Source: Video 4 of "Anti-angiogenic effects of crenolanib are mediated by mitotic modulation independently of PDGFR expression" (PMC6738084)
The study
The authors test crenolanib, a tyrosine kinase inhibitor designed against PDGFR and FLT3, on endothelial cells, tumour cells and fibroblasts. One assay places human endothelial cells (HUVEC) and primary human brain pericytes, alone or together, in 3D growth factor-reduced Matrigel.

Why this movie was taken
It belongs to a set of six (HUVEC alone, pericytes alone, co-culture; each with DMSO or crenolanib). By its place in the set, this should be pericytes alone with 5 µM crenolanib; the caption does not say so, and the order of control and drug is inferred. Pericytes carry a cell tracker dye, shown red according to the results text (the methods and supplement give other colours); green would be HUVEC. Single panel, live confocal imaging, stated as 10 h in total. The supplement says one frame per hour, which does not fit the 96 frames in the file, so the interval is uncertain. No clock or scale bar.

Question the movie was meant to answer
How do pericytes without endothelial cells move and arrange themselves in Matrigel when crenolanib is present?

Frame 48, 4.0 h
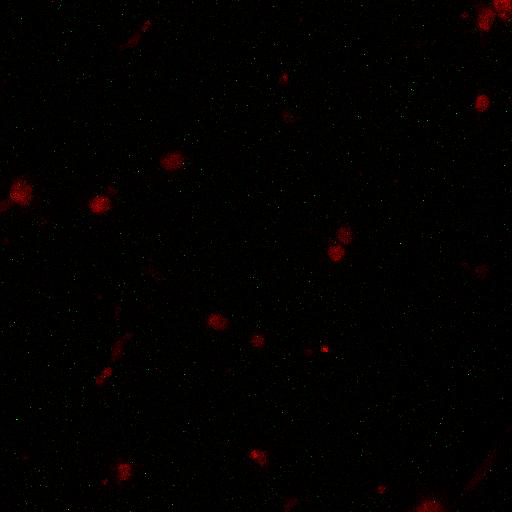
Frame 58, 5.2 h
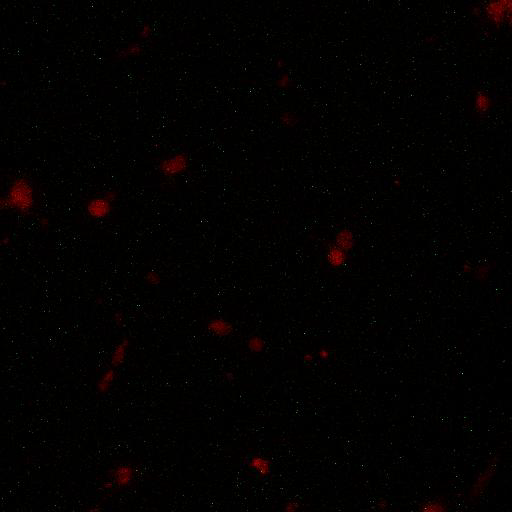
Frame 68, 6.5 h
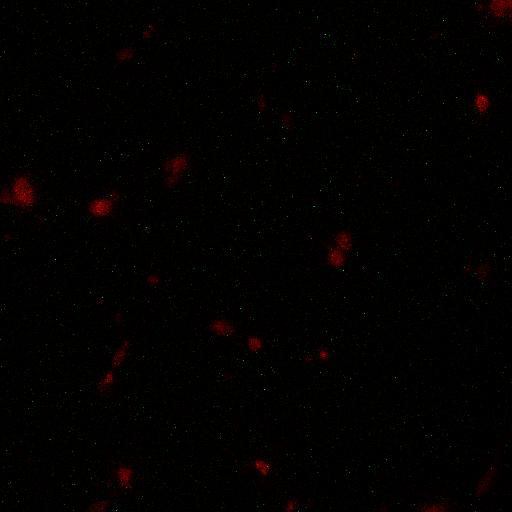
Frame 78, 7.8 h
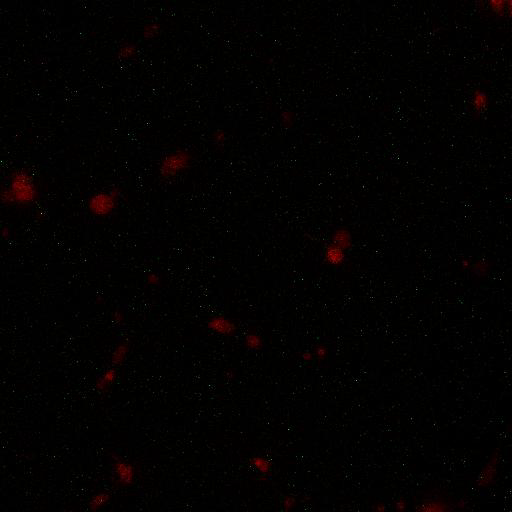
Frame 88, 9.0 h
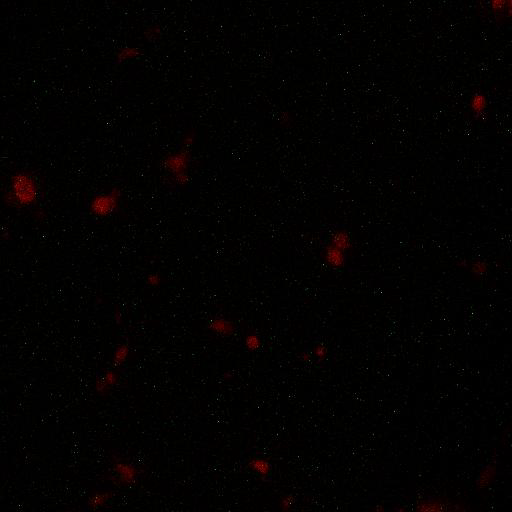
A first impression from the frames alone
The oval pericyte may turn toward the small body before it moves, so the larger cell could be reeling it in. The notes read the small body as a crawling cell. In the close-ups the oval pericyte lies roughly horizontal until about 4 h. It then tilts its long axis up toward the side where the small body lies by about 4.5-5.6 h, before the body's first jump at about 5.9 h. The body travels an almost straight path in steps to that end of the cell and stops there, while its former neighbour stays put. The oval cell puts out a lobe on its opposite side during the early steps. This order fits a thin, dim process (filopodium, cytoneme or retraction-fibre-like tether) from the oval cell that grips the small body and pulls it in by repeated contraction. It also fits chemotaxis by a small cell. The tether is inference; no link is visible before arrival.

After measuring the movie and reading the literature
Small pericyte joins bigger one; no tether seen
A larger pericyte tilts toward a small neighbour before the small one travels over and joins it, but this is one event, no link between them can be detected, and the small body once stretches forward by itself before moving, which fits ordinary crawling better than being pulled.

What cannot be tested comes first. There is no membrane, nuclear or matrix label, so no force or link can be shown directly, and the turn-then-travel sequence is a single event.

What is seen agrees with the first reader. The oval pericyte lies nearly level until about frame 40, then turns until its axis (38-42 degrees) matches the bearing of the small body (37-38 degrees) at frames 60-63. The body leaves at frame 63 and travels in two bursts with a pause, 93 pixels in 20 frames, the longest run in the movie. Its former neighbour stays. The level starting posture is partly left over from an earlier merger of the oval cell with another small neighbour, before the supplied clock begins.

Reeling in is not supported. The line between the two is no brighter than its flanks before or during departure, whereas the bridge of the earlier merger read 15-30 counts. The search would have found an added line of half a count, but that line was added after compression, so the real limit is worse. The path bows by 14 pixels, the oval cell does not recoil, and its axis leaves the bearing during travel.

Evidence for self-driven crawling is moderate. In one clear instance, frames 69-71, the body's front advances and holds while the rear lags, before the next run. The same test does not show a longer front in most moving frames (3 of 5, 4 of 8), and resting frames are lopsided too (17 of 18). A pulled body might also stretch.

The turn deserves a fair hearing. In the same window only 2 of 13 other elongated objects turned as much; allowing any 22-frame window, 10 of 16 did. Pointing at some neighbour is common: 6 of 15 elongated cells at frame 62. This pair was chosen afterwards.

In Video 3, by its place the DMSO control, two more cells travel to others without a visible link. In the one measured, the target pair's axis swung past the bearing before the jump. So such joining does not need the drug, if the inferred movie order is right.

The paper reports only that pericytes alone form no cords. Supplementary Figure 3B could not be opened. Migration by protrusion and contraction is established.

I conclude that a small pericyte or fragment probably moved by itself and joined a larger one (about 70%). What guided it is unknown, and a hidden tube or strained gel remains possible.

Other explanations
These are mechanism shares beside the 70% above.
1) Reeling in by a process of the oval cell, about 7%. For: order, alignment just before departure, rarity of the turn in that window (2 of 13). Against: 0 links found, bowed path, axis off the bearing during travel, no recoil. A very thin or dye-poor tube is not excluded.
2) Pull or guidance through strained gel, about 12%. For: alignment and directed travel. Against: the closer neighbour, at a similar bearing until frame 62, stays put. Gel not imaged.
3) Undecided remainder, including passive movement on the gel surface, about 9%.
4) Drift, focus or gel flow, about 2%: other cells do not share the motion; the videos are maximum projections.
Chemotaxis is not an alternative to crawling; it may set the direction and is untested.

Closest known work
Nearest opened: PMC6980736 (passages), a model of 3D migration in which protrusions adhere, then contract and displace the cell body. Same cycle; differs: simulated single cell, no target.
PMC10605924 (passages): 30-100 um contractile protrusions pull matrix and the cell's own body. Differs: cancer spheroids, visible protrusions, no other cell reeled in.
PMC9256725 (passages): nanotubes between brain pericytes and astrocytes. Differs: mitochondrial transfer, no pulling.
Search openings only: PMC6173884 (pericyte nanotubes), PMC8074759 (protrusions cluster A549 cells).
Left as new: only that one pericyte turned toward a body about 2.4 h before it came; 8 searches found no such report.

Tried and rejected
Link search by corridor, all-direction rank and stabilised averages: none found, while the measure found injected lines and the early bridge. Recoil: none. 'Turns are common everywhere': withdrawn for the same time window (2 of 13), kept only for any-window comparison. 'The body leads with its front at every step': withdrawn after the edge test; one clear event kept. Video 3 as support for turn-first: axis overshoots. Drift and repeated frames: no.

